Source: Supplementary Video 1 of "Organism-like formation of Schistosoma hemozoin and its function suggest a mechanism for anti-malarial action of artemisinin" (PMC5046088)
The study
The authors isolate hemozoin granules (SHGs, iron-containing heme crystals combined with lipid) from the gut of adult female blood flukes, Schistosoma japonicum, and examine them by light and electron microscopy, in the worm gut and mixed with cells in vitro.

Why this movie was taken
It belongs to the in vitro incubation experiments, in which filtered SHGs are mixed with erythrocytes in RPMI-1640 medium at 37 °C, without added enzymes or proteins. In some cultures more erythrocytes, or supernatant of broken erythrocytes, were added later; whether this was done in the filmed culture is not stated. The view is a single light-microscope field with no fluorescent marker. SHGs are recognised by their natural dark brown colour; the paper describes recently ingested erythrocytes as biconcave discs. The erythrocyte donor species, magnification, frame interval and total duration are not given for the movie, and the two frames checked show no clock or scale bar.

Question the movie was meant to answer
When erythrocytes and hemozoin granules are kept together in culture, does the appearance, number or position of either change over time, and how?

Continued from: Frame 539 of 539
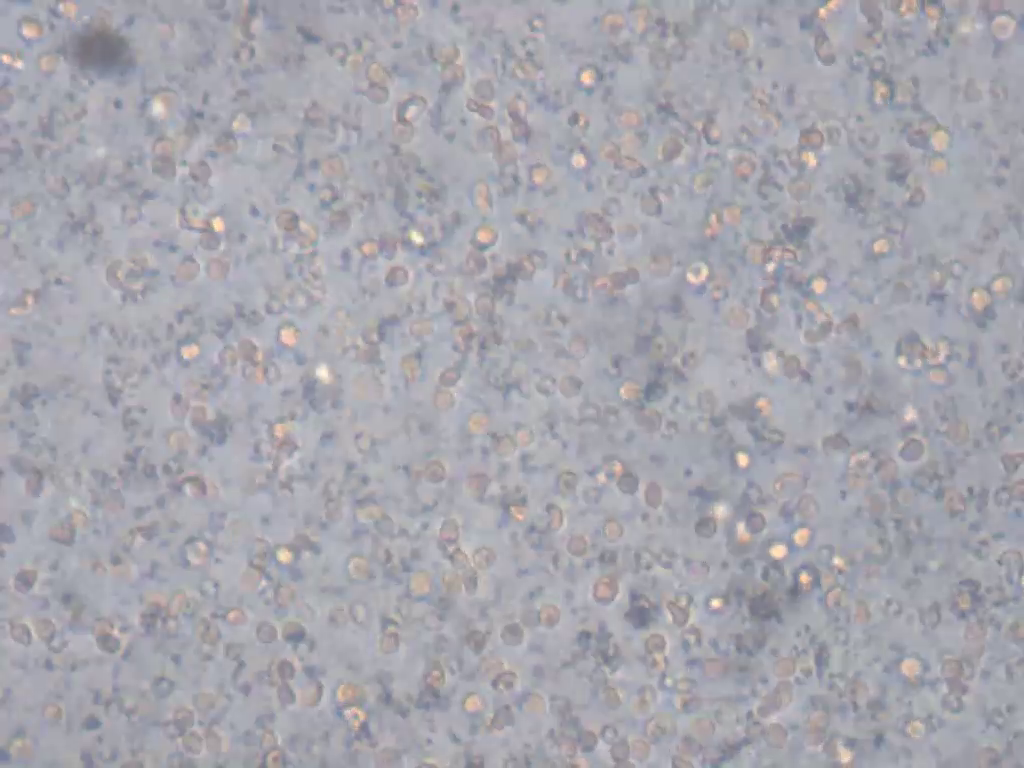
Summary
In the living fluke, gut proteases digest hemoglobin from broken erythrocytes, and the freed heme is crystallised with lipid as hemozoin. This culture keeps only granules and erythrocytes, with no added enzymes. With no visible clock, times are frame numbers.

Erythrocytes start dispersed at several depths (frame 1), then accumulate on the floor, mostly by about frame 30 and more slowly to frame 127, probably by settling. The layer then holds roughly steady to about frame 260, while refractile cells become more numerous and peak near frame 250. It thins mainly between about frames 280 and 400, losing roughly a third of its recognisable flat discs, and then changes little. Dense settled cells should not leave still medium unaided, so flow, disturbance or lysis must be considered. A dark body carried sideways after frame 519 shows that the medium was moving at least then. No cell was seen to burst.

A minority stay anchored from about frame 267. Compact refractile cells become more numerous again from about frame 430, and several are seen arriving as pale glows that sharpen. The large hemozoin aggregates stay fixed without clear growth, while dark material becomes more extensive between cells.

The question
The movie answers this partly. Erythrocyte number in the focal plane clearly changes, rising steeply at first, falling between about frames 280 and 400, then levelling. Their appearance changes too: refractile cells give way to flat discs early, then return in two waves, around frame 250 and after frame 430. Positions turn over, except for an anchored subset, and the layer becomes more static late. Large hemozoin aggregates keep their places and approximate size throughout; the dark body near the end drifts in. The cause of cell loss is unresolved: it is compatible with lysis, but no burst or traceable ghost shows it, and there is no granule-free comparison.

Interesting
First, a few erythrocytes, including a ring-like and a very bright compact cell, hold position from about frame 267 to 539. They may be altered cells stuck to glass or fine pigment. In other work hematin makes erythrocytes spherical and then lyses them (PMC10969559), so heme damage is possible, but arrivals account for at least some bright cells. Granule-free cultures, coated floors and scanning electron microscopy would test this.

Second, bright erythrocytes repeatedly sit beside the largest hemozoin mass. One stays from about frame 32 until its profile shrinks at about frame 208 and disappears by 246; others arrive and stop there from frame 323 on. This could mean adhesion to its lipid, and in the worm gut granules do surround erythrocytes (PMC11881329), but similar retention occurs elsewhere here, so confidence is low. Gentle flow, with inert particles of matching size as controls, would test it.

Third, fine and clumped dark material late in the film exceeds that in the early layer at comparable cell density, so uncovering by departing cells is probably not the whole cause. Late-settling or clumping granules, cell fragments or new pigment could add to it. I am fairly sure of the increase, unsure of its source. Labelling erythrocyte membranes, measuring released hemoglobin, and assaying hemozoin over time against granule-only and erythrocyte-only cultures would separate these.

